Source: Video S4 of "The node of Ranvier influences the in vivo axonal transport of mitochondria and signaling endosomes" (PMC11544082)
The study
The authors expose the sciatic nerve of living, anaesthetised mice and use confocal time-lapse imaging to follow organelles in single motor axons around the node of Ranvier, a short unmyelinated axonal domain. They compare axons supplying a fast and a slow muscle.

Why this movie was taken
It is a representative recording of signaling endosomes in one motor axon of a ChAT.eGFP mouse, with no disease model. eGFP (green) fills cholinergic, i.e. motor, axons; the narrow green segment near the middle is the nodal constriction, with wider internodes on both sides. Fluorescent HcT (magenta), an atoxic tetanus toxin fragment injected into a leg muscle at least 4 h earlier, is taken up at axon endings and marks signaling endosomes. The muscle injected is not stated for this clip. Top: eGFP; middle: HcT; bottom: overlay. Circles and lines appear to be tracking marks. The arrow shows retrograde (towards the cell body), right to left. Frame interval 0.53 s, 400 frames, 3 min 32 s in total, played at 20 fps. Scale bar 10 µm.

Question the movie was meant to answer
How do signaling endosomes move, and what paths do they take, along an axon segment containing a node of Ranvier?

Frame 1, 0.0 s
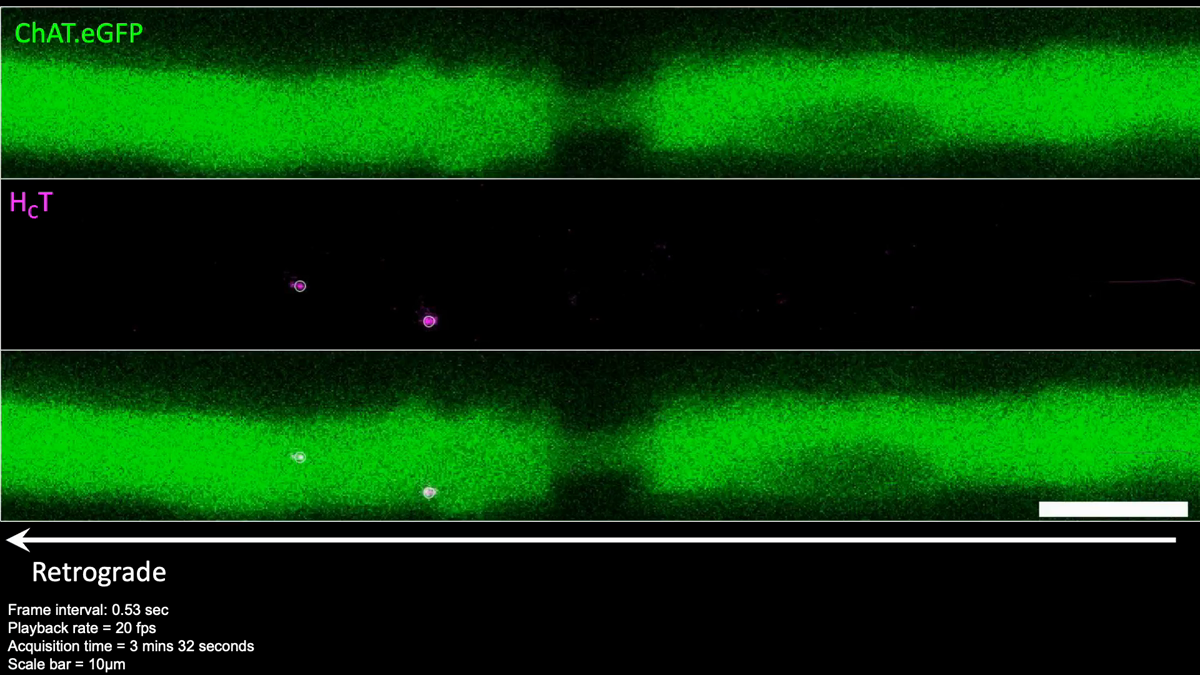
A single motor axon is moving signaling endosomes from its muscle terminals toward its cell body in the spinal cord, and here it has to pass them through a node of Ranvier. From other work, HcT enters at the neuromuscular junction and is sorted into endosomes that carry neurotrophins and their receptors, such as TrkB and p75NTR. Cytoplasmic dynein pulls these carriers along axonal microtubules, whose minus ends face the soma, usually at around one to a few µm/s with pauses. They deliver survival and growth signals from the periphery.

The eGFP-filled cytoplasm is about 6 µm wide in the internodes and narrows to about 2–3 µm over some 6 µm at the constriction, which probably includes the paranodes as well as the very short node itself. Tracks and organelles must converge there, so the movie can test whether endosomes slow, pause or change lanes.

At the start, two HcT-positive endosomes stand out, both on the cell-body side, about 8 and 17 µm past the constriction. One lies near the axon's edge and the other deeper within its outline, so cargo is not confined to one path. No clear endosome occupies the node. One frame cannot show whether either is moving.

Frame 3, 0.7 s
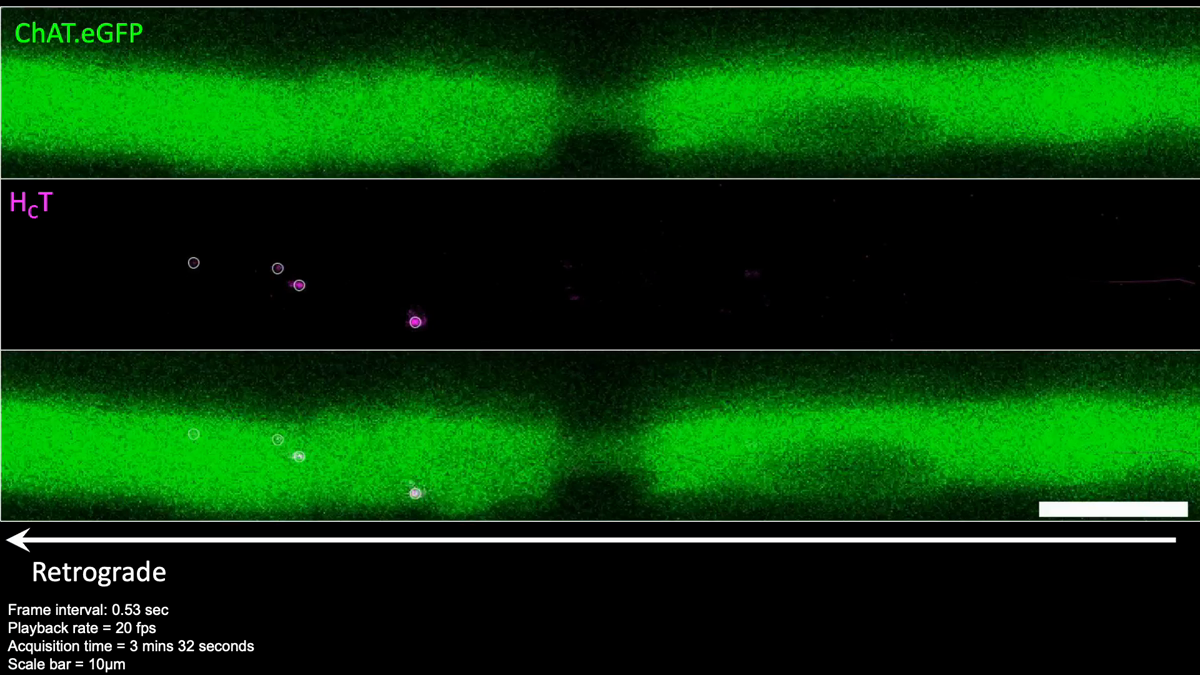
Two neighbouring endosomes in the same axon are now behaving differently, so transport here is regulated cargo by cargo rather than carried by a bulk flow. The bright endosome near the axon's edge advances about 0.9 µm toward the cell body, roughly 1.3–1.7 µm/s, a speed typical of dynein on microtubules and far above what diffusion would give a carrier this size. The deeper one stays put within measurement error. It is probably pausing, perhaps with its motors disengaged, in a tug-of-war with kinesin, or held up by an obstacle, though one step cannot tell these apart.

Two fainter HcT-positive endosomes are now marked farther toward the soma, in the opposite half of the axon. They probably came into the focal plane or rose above detection, so their direction is still unknown. The four endosomes are spread across the axon's width, supporting several parallel paths. None is clearly in the node yet.

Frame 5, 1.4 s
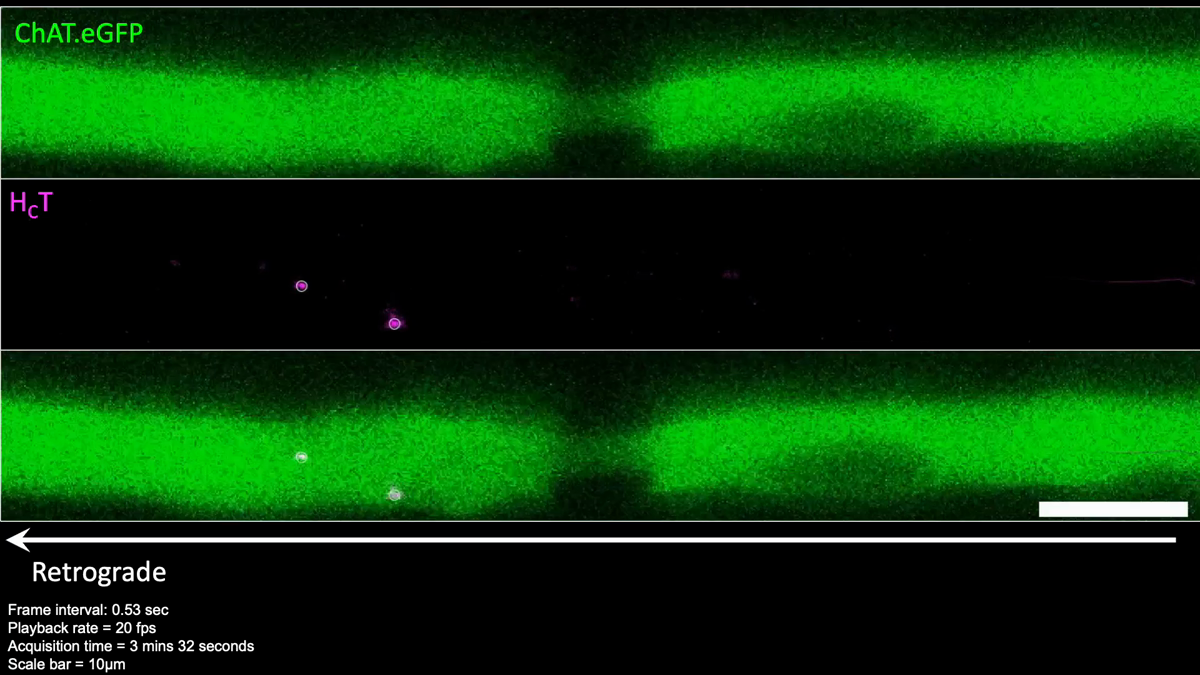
The axon is now carrying several signaling endosomes toward the soma at once, while one neighbour stays still. The edge endosome advances another 1.4 µm, about 2–2.6 µm/s and faster than its previous step. Its dynein team is probably well engaged on a clear stretch of microtubule. It stays near the axon's edge, as expected if it is following one track.

The deeper endosome remains within measurement error of its position, which strengthens the case for a pause. The two faint endosomes lose their tracking circles, but weak HcT spots lie about 1 µm closer to the soma. They are probably the same carriers, moving retrogradely but dimming, perhaps by leaving the focal plane.

On the distal side, a faint HcT spot, also visible earlier, shifts about 1.5 µm toward the node and now lies about 5 µm from the constriction. A dimmer spot near the constriction's soma-side end barely moves, but is too weak to call a pausing endosome. No passage through the node is seen yet.

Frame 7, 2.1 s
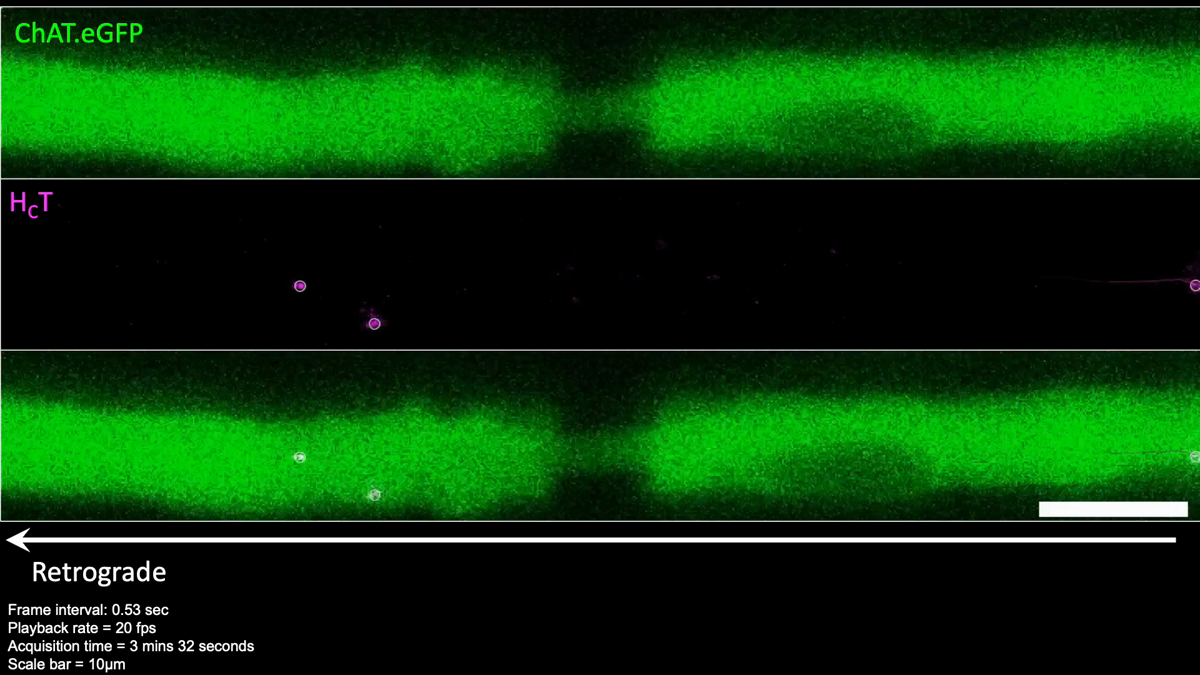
The motor axon keeps one endosome running and its neighbour parked, while new cargo appears at the distal end. The edge endosome advances about 1.3 µm toward the soma, roughly 1.9–2.5 µm/s, close to its last step and on the same line along the axon. This suggests sustained dynein-driven movement on one track. Weaker HcT signal just to its inner side moves with it, possibly a membrane tubule or a second carrier.

The deeper endosome still has not moved appreciably, making a pause of about 2 s likely.

A newly marked endosome lies where the distal internode enters view, presumably arriving from the muscle side. The thin line ahead of it was there before it was marked, so it is probably a tracking mark rather than cargo.

The faint distal spot shifts about 1 µm, to roughly 4 µm from the constriction. The two dim soma-side carriers are no longer reliably detectable. No endosome has visibly crossed the node.

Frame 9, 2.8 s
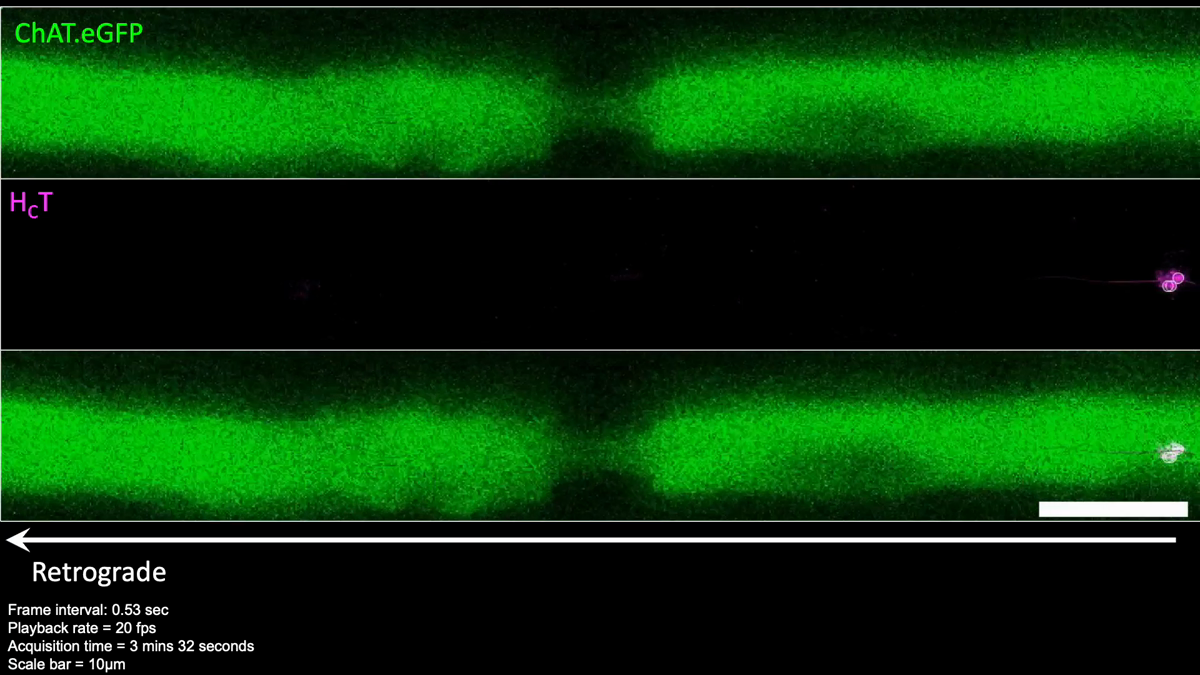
The motor axon is bringing a new pair of signaling endosomes in from the muscle side. Two marked HcT-positive carriers now sit less than 1 µm apart in the distal internode. If the leading one is the carrier just seen entering, it has advanced about 1.8 µm toward the node, roughly 2.5–3.4 µm/s, a fast dynein-like run. If it is the trailing one, the step was nearer 1.2 µm. They probably travel on neighbouring microtubules or as a closely spaced group.

Both soma-side endosomes vanish almost together, too abruptly for transport out of view. The eGFP outline changes too, so the nerve probably shifted in depth, taking them out of focus. A faint HcT haze remains where the deeper endosome was parked, suggesting it is still there.

A very weak HcT streak lies within the constriction. It is too far from the earlier faint distal spot to be clearly the same carrier, so nodal passage remains unproven.

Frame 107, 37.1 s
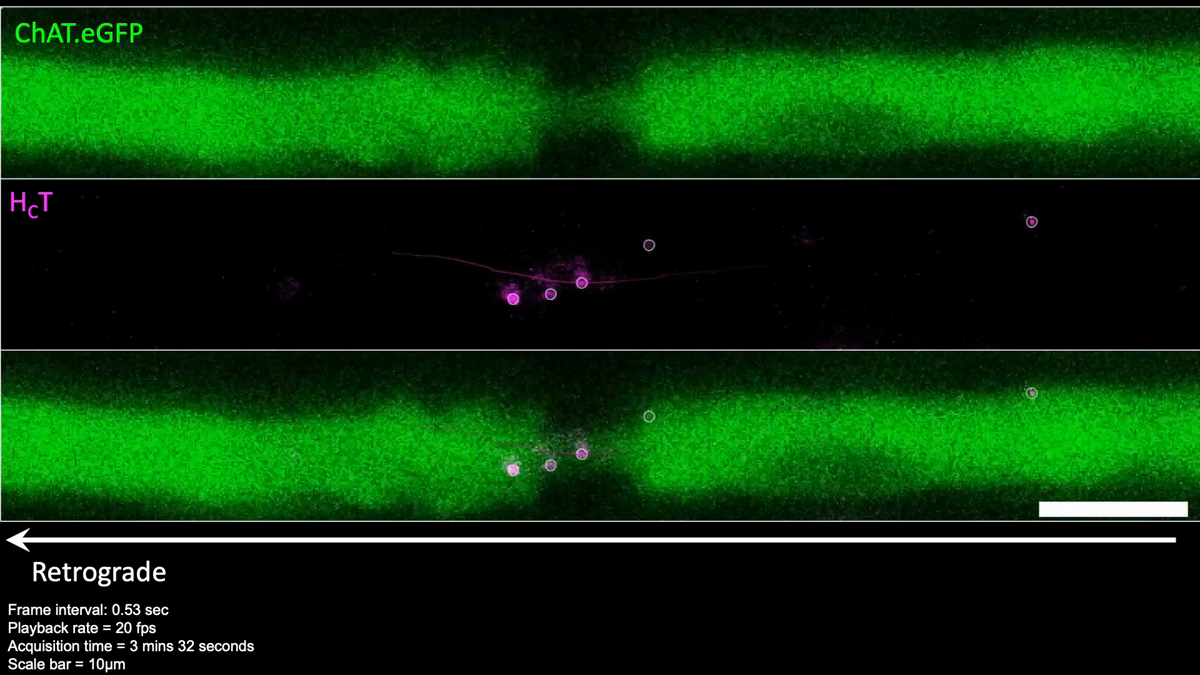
The motor axon now has signaling endosomes bunched at its node of Ranvier. The pair that entered from the muscle side headed a loose convoy, which crossed the distal internode at only about 1.3 µm/s on average because carriers repeatedly stopped for seconds, well before the narrowing, and ran again. Its leading carrier crossed most of the constriction at about 2 µm/s, then crept just 1.7 µm in about 4 s on entering the soma-side internode. Two others follow through the neck at a similar 0.5–0.7 µm/s.

A much fainter carrier probably made the first passage, at about 5–10 s. Crowding of cargo, neurofilaments and microtubules into a narrow cross-section could slow carriers, but pauses in the wide internode show that regulated motor engagement is also likely. The trailing carrier lies on the thin curved line, probably its plotted path.

A lone endosome along the distal internode's edge sat still for about 8 s and now runs near 2 µm/s, still far from the node. The original edge endosome passed the parked one by about 4 s. The parked signal dims after about 22 s but keeps its distance from the node, consistent with a long pause or an immobile HcT site.

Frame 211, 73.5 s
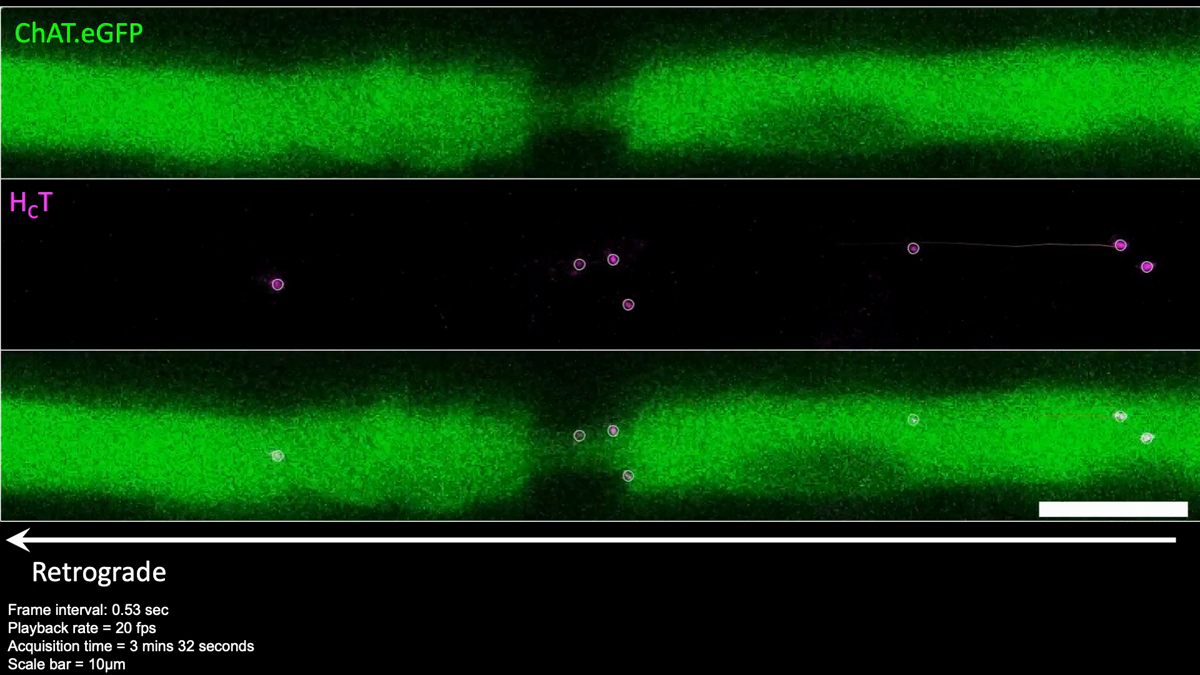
The node of Ranvier is again holding signaling endosomes up, but these are different carriers. The earlier bunch left the neck by about 40 s, then ran at about 2 µm/s past the parked spot and out of view. A new carrier entered the constriction at about 62 s and has stayed in its distal half since. Over the last 3 s a leader less than 1 µm ahead creeps about 1 µm toward the soma, while this partner slips back about 0.5 µm, perhaps through brief kinesin engagement or a weakly attached dynein team. A third covers about 1 µm quickly, then nearly stalls at the edge of the distal internode, off the line of the narrow neck, where it may have to change tracks.

Pausing is not confined to the node, so narrowing cannot be its only cause. An endosome far out in the distal internode has been parked for about 8 s as another approaches it along a neighbouring path at about 0.6 µm/s. About 17 µm past the node, an HcT spot has brightened again at the parked endosome's original distance, supporting a pause exceeding a minute, or an immobile HcT compartment.

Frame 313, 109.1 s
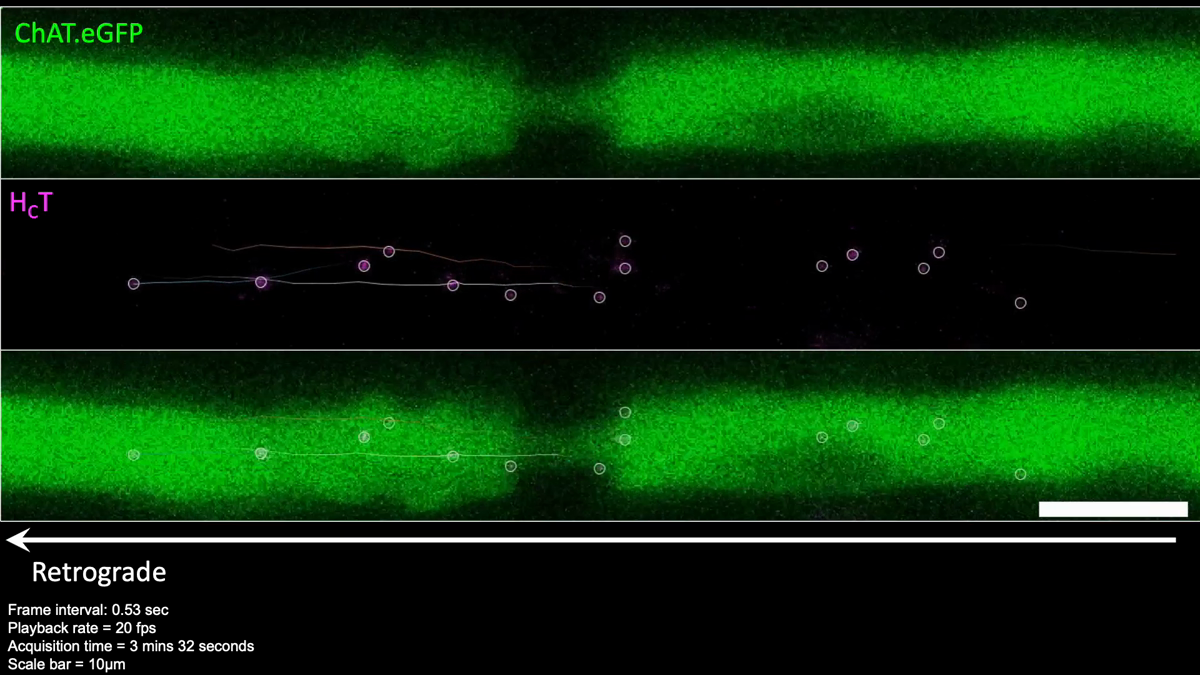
The motor axon is carrying signaling endosomes along several separate lanes, and its node of Ranvier slows them selectively. The carrier that had slipped back stayed in the distal half of the neck, wandering back and forth by about 2 µm, and this site did not clear until about 96–101 s. Its former leader and the one from the distal mouth crossed meanwhile at about 0.6–1 µm/s, on lines to either side of the neck's axis, so a held carrier does not block the passage. The endosome parked far out in the distal internode ran off at about 75 s, so its stop was an ordinary pause.

In the last 3 s a bright carrier leaves the constriction, covering about 4.4 µm, mostly in one fast burst, after spending about 8 s inside. Another probably crosses the node's soma-side half at about 2 µm/s. Two others barely move at the distal mouth; one marks a faint HcT site there since about 22 s.

Beyond the node, one carrier overtakes a neighbour about 1 µm to its side, near 2.5 µm/s against 1 µm/s, as expected for separate microtubules or different dynein engagement. Others pass the parked endosome, still about 17 µm past the node, and continue somaward, so it does not block the route.

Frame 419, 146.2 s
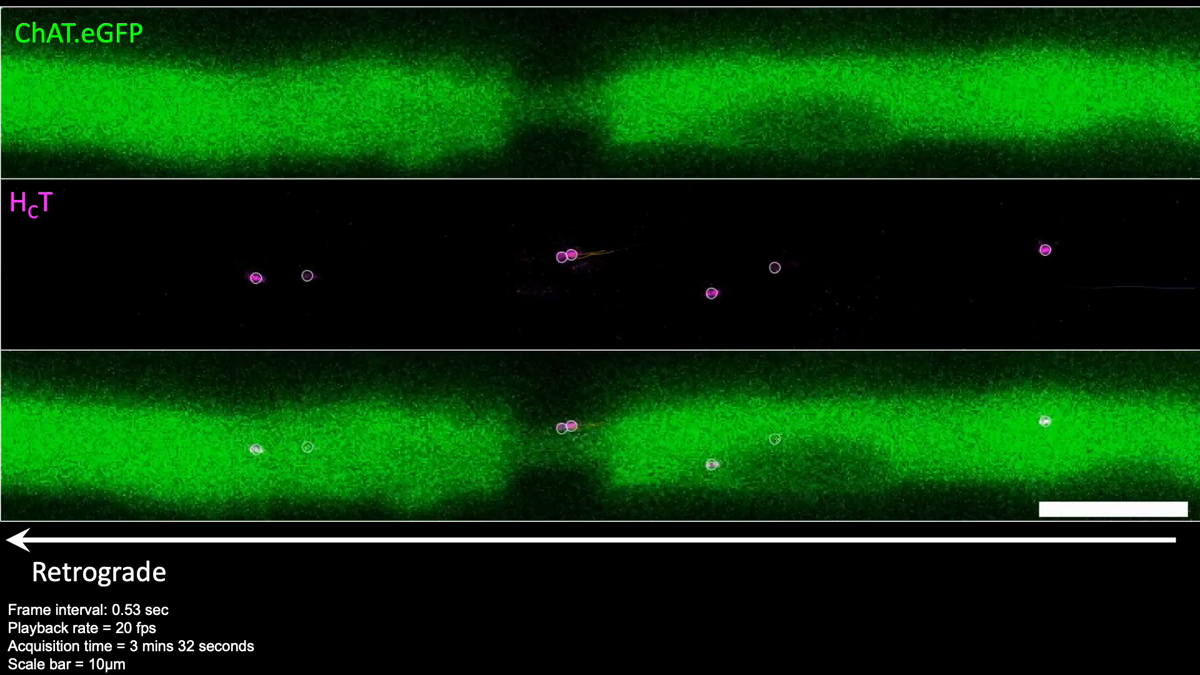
The motor axon still holds some signaling endosomes at its node while others run freely. A bright HcT carrier crossed the distal internode in runs and pauses, stopped for about 4 s at the mouth of the neck, advanced about 3.5 µm into it and has now stayed near mid-constriction for almost 3 s. A second is resolved less than 1 µm from it. Its plotted path funnels inward from the distal internode, so it converged on the neck before stalling.

A companion on nearly the same line stopped for good, at least so far, about 30 µm short of the node at about 130 s. It had been running somaward, so a moving carrier can become a parked one.

In the distal internode, one HcT spot resolves into two: one runs about 5 µm somaward at 1.8 µm/s while the other barely moves. Two overlapping carriers probably separated, though fission is possible. The runner also shifts nearly 2 µm across the axon beside an eGFP-poor indentation, so lanes can bend.

Past the node, one carrier paused for about 8 s (114–122 s) just beyond the long-parked spot, then ran on. That spot is still about 17 µm past the node, making a tethered HcT compartment likelier than an ordinary motor pause.

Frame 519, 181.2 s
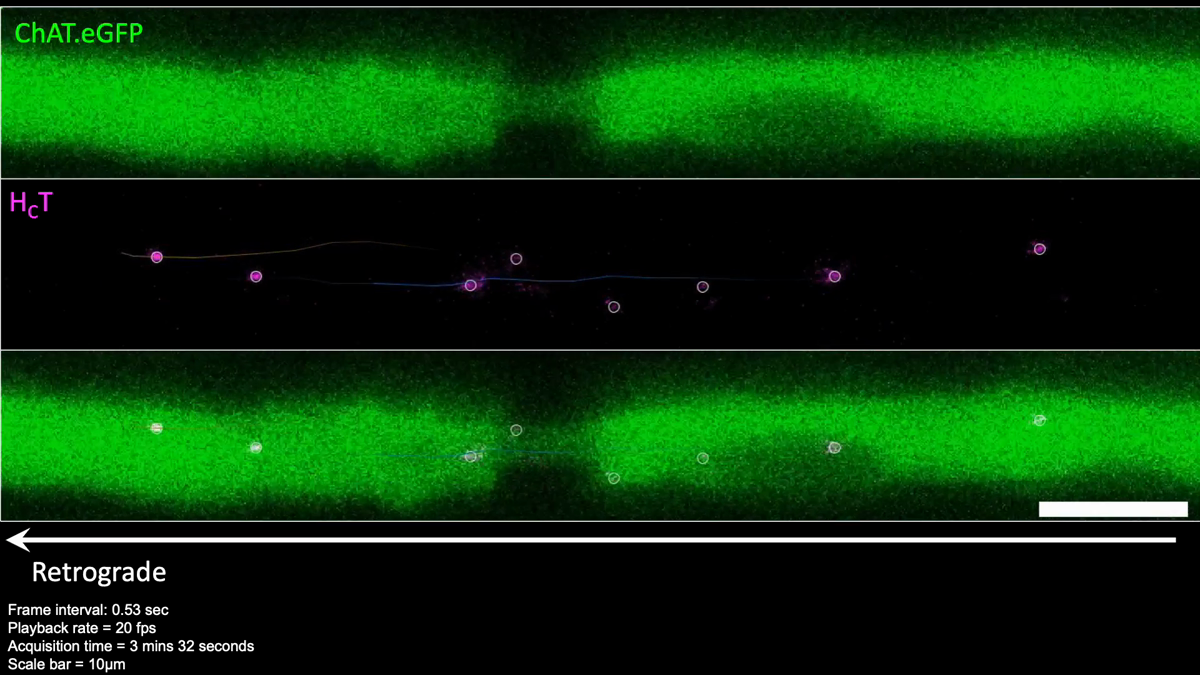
The motor axon's node of Ranvier sent one signaling endosome backward before letting it through, then passed another at full dynein-like speed. The bright carrier stalled at 146.2 s slipped about 2.5 µm back toward the muscle at about 149–151 s, waited about 10 s at the neck's distal end, then crossed in about 4–5 s. It now runs at about 2.4 µm/s past the long-parked spot, on a lane roughly 1.5 µm to its side. The distal runner also reversed, backing almost 4 µm in about 3 s before resuming and entering the neck. That speed suggests active kinesin-driven movement, although motors are not labelled.

The later bright HcT carrier runs from mid-constriction to 1–2 µm inside the soma-side internode, about 6 µm in under 3 s (near 2.2 µm/s). Its plotted path runs almost straight from the distal internode through the neck, so it may need no lane change. A faint carrier at the distal mouth barely advances, so slowing remains selective.

The long-parked spot, still about 16–17 µm past the node, and the far-distal one that stopped at about 130 s have hardly moved, which favours tethered HcT compartments in both internodes. Two distal carriers approach at roughly 0.9 and 1.3 µm/s.

